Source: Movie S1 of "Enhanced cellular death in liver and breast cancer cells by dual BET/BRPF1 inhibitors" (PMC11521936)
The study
The authors add small molecules with an acetylpyrrole-thiazole scaffold, made to bind bromodomains (protein modules that recognise acetylated lysines), to cultured human liver and breast cancer cells, and follow cell shape, growth and survival.

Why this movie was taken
It is the untreated control for a set of movies in which the same cells receive one of six compounds. The cells are MDA-MB-231, a human triple-negative breast cancer line, growing in a 96-well plate. The methods describe control wells given only the carrier (0.1% DMSO); the caption says just "untreated". One greyscale panel, filmed in an Incucyte S3 at 10x; no fluorescent marker is mentioned. Cells were imaged every 2 h. The printed clock runs from 2 d 12 h to 2 d 20 h in the usable frames, and only about three frames are distinct; what time zero refers to is not stated. Scale bar 400 µm; field 1.75 x 1.29 mm.

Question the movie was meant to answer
What do the shape, density and condition of these cells look like over time when no compound is added?

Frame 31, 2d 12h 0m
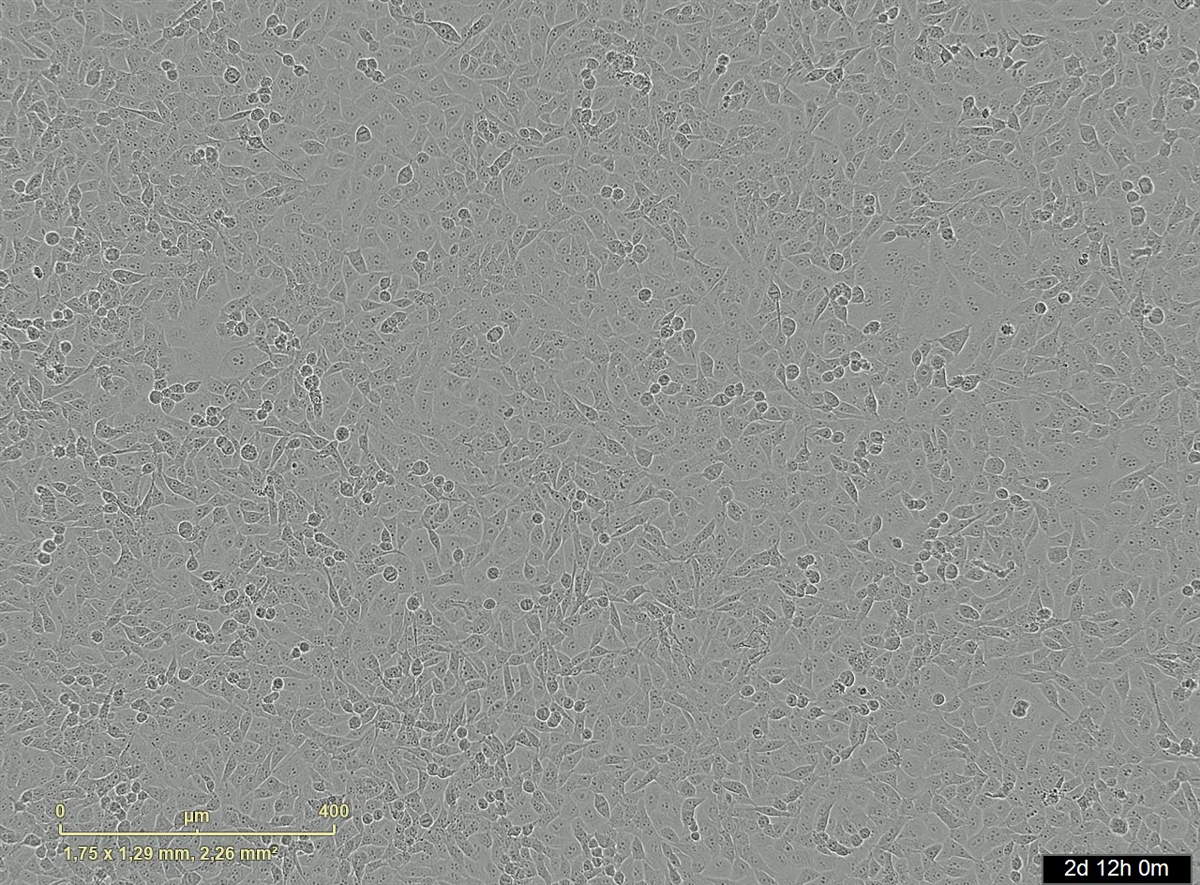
These MDA-MB-231 cells have grown from a sparse scatter into a crowded, almost continuous layer. At 0 d 0 h they covered about a quarter of the floor as single cells and small groups; coverage reached roughly 60–65% by 1 d 4 h, 90% by 1 d 18 h and nearly all by 2 d 8 h. Division probably drives most of this, with spreading adding to it: in one early case a flat cell is followed 2 h later by a tight round pair, and after another 2 h by two flat neighbours. The line is mesenchymal-like. In other work its E-cadherin promoter is silenced by methylation (PMC6875428), so neighbours touch without the tight seal of an epithelium, and its mutant KRAS and p53 favour proliferation. Bromodomain readers such as BRD4 help drive its growth genes; this untreated well shows what the cells do with that machinery left alone.

Most cells are attached polygons or spindles, with nucleolus-like dots that fit active ribosome production. Pale patches that resemble gaps are mostly very broad, thin cells, since faint nuclei lie within them. One such cell, with an unusually large cluster of nucleoli, gave way to a giant sphere at 2 d 6 h; by 2 d 8 h the same place held flat cytoplasm with several nucleolar groups, as if a probably polyploid cell had entered mitosis and respread.

Some rounded cells contain a plate-like bar and are probably in mitosis; others may be loosely attached or crowded out, and ragged, granular clumps are probably dying cells. No death or DNA marker separates these fates.

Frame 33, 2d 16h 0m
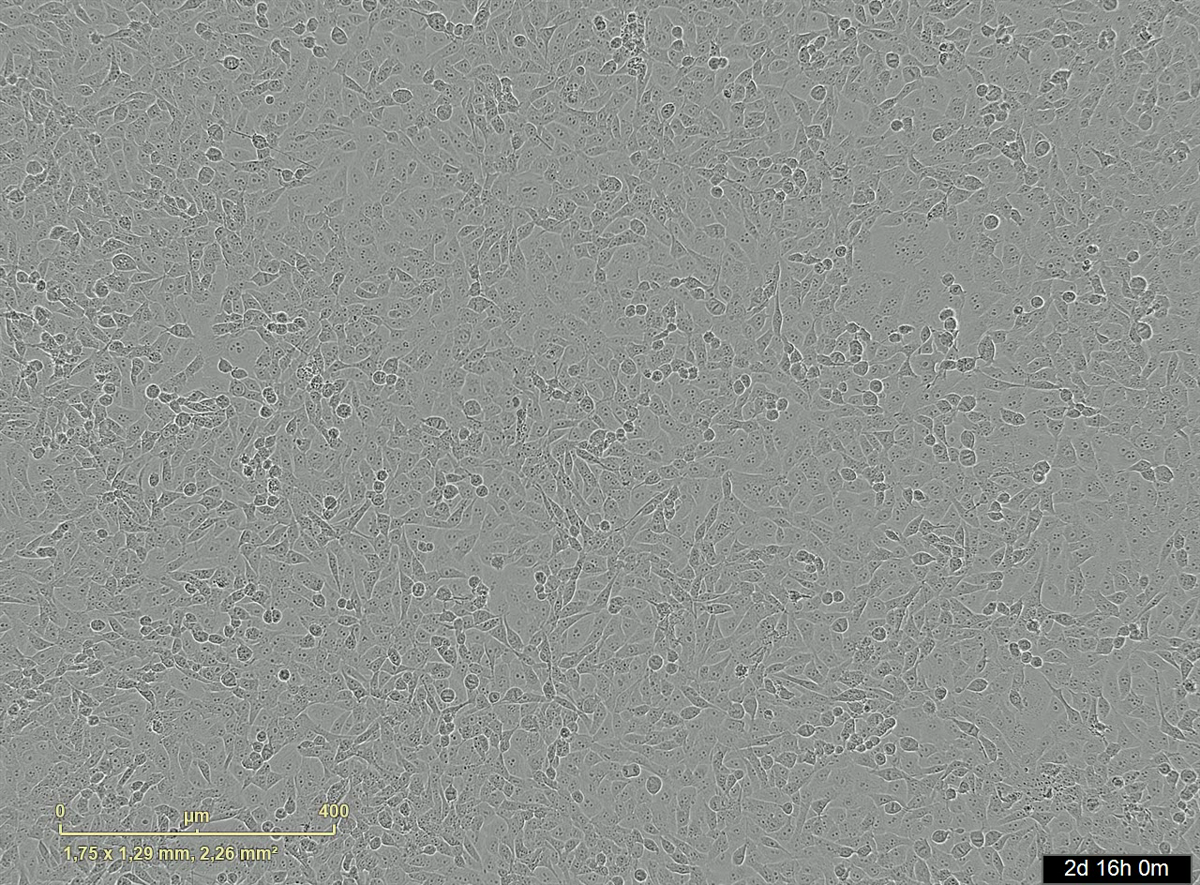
The culture stays crowded and attached, but its cells keep rearranging: over 4 h most neighbours have shifted enough that few can be matched with confidence. One broad, flat cell with several nucleolus-like dots stays recognisable in a pale patch, and spindle and polygonal cells have moved into much of that patch. Faint nuclei there suggest that it was not bare floor but very thin cells, so the newcomers are probably pushing between or over them. Crawling, driven by actin protrusion at the front and myosin contraction behind, probably accounts for this, with spreading of daughters as another source. Hardly any bare floor can be detected at either end of the interval, so further division must pack the layer more tightly rather than extend it. Another pale patch holds a giant cell whose nuclear region carries more than ten nucleolus-like dots.

Rounded cells remain at broadly similar abundance, most of them in new places, and some again show a plate-like bar. Because mitotic rounding in cultured human cells usually lasts about an hour, these are probably newly dividing cells. Not every round cell fits: two neighbours stay round and almost fixed at 12, 14 and 16 h, too long for ordinary mitosis, so they are probably arrested, dead or loosely attached. Close to them a ragged cell is followed by a small, shrunken body, probably one death. Granular clumps persist without widespread detachment, consistent with limited background death.

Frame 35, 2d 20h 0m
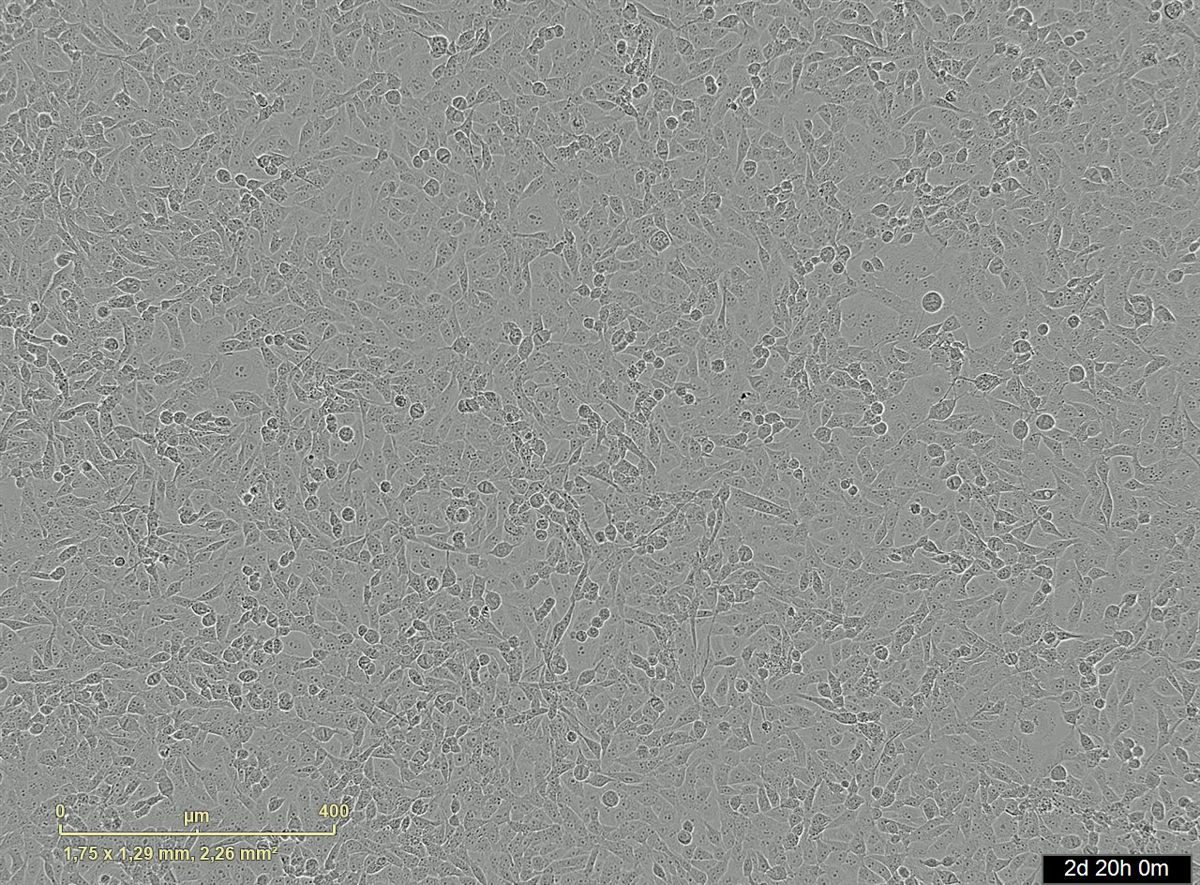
The untreated population keeps turning over within a crowded, essentially complete layer. Rounded cells remain at roughly similar abundance but mostly in new places, and several again contain a plate-like bar, as expected if different cells enter mitosis while earlier ones divide and respread. A group of four rounded cells now sits near the field's edge where only flat cells lay at 2 d 18 h. They may be two sets of daughters or one multipolar division, though cells could also have moved together. The two neighbouring cells that were already round at 2 d 12 h are still round and side by side, so they are not ordinary mitoses; rounding here mixes division with arrest, death or loose attachment.

Movement is uneven. The broad flat cell, roughly 80 µm across, persists in its pale patch, as do a nearby string of elongated cells and a granular clump, while many cells around them have rearranged; their shared displacement of about 35 µm is a field offset, not migration. The flat cell may be polyploid. Giant polyploid cells are known in this line, though described mostly after drug or hypoxia-like stress (PMC11354328, PMC4690326). In the patch with the many-nucleolus giant cell, an unusually large rounded cell now shows a plate-like band, so a large cell there may be in mitosis.

Debris-like material persists and has spread wider in one corner of the field, but no wave of shrinkage or detachment appears. The control therefore still looks viable and motile, with probable ongoing division and limited death. With the floor already covered, coverage no longer reports growth.

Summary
MDA-MB-231 cells left without compound multiply from a sparse scatter to a full, crowded layer, then keep rearranging within it by crawling, dividing and respreading, while a few probably die. Crawling normally couples actin-driven protrusion to adhesion and myosin contraction. In other work, the line's scarce E-cadherin leaves neighbours free to slide past one another, and bromodomain readers such as BRD4 support its growth genes; this movie measures neither.

Cells cover about a quarter of the floor at 0 d 0 h, 60–65% at 1 d 4 h, 90% at 1 d 18 h and nearly all by 2 d 8 h. From 2 d 12 h to 2 d 20 h hardly any bare floor is detectable; the pale patches are mostly very broad, thin cells. Most neighbours change within 4 h. Rounded cells stay similarly common but mostly in new places, some with a plate-like bar, suggesting that successive cells enter mitosis, although two neighbours stay round for all 8 h and so are not ordinary mitoses. Granular clumps persist without widespread detachment. Late in the movie the population looks steady while individual cells change.

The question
The movie answers this well for shape and density. Without compound, scattered polygons and spindles spread, divide and fill the floor in about two days, then pack together and remain mostly attached and viable-looking. Coverage first doubles in about a day, which reflects spreading as well as division and is not a doubling time. At least one division can be followed at 2 h spacing: a flat cell, then a tight round pair, then two flat neighbours. Once the floor is full, coverage cannot report growth, so the last 12 h say little about proliferation. Death looks limited, though no marker confirms it, and whether the well received DMSO is unclear. The baseline is useful: in three sister wells starting from similar coverage, compounds 2 and 4 level off near half coverage and compound 1 stays near a third.

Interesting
First, a giant flat cell with a large cluster of nucleolus-like dots gives way to an outsized sphere at 2 d 6 h, and 2 h later the same place is flat again with several nucleolar groups. At 2 d 20 h another unusually large rounded cell in that patch shows a plate-like band. A polyploid subpopulation that still enters mitosis would explain both; division failing into a multinucleate cell, or a successful division, are both possible outcomes. Confidence is moderate; a live DNA dye, membrane label and ploidy measurement would test it.

Second, granular debris builds up locally rather than everywhere. A clump near one edge is already present at 2 d 4 h and is stretched out later, while material in one corner appears between 2 d 4 h and 2 d 8 h and is widest at 2 d 20 h. Local death, debris swept together by crawling cells, or drifting material could explain this. I am fairly sure of the local change, but not of its cause; caspase-3/7 and membrane-permeability dyes with frequent imaging would separate these.

Third, four rounded cells cluster at 2 d 20 h where only flat cells lay 2 h before. They could be two daughter pairs dividing together, one multipolar division, or cells that moved together. Confidence is low; imaging every 5 to 10 minutes with histone-labelled nuclei and lineage tracking would decide.

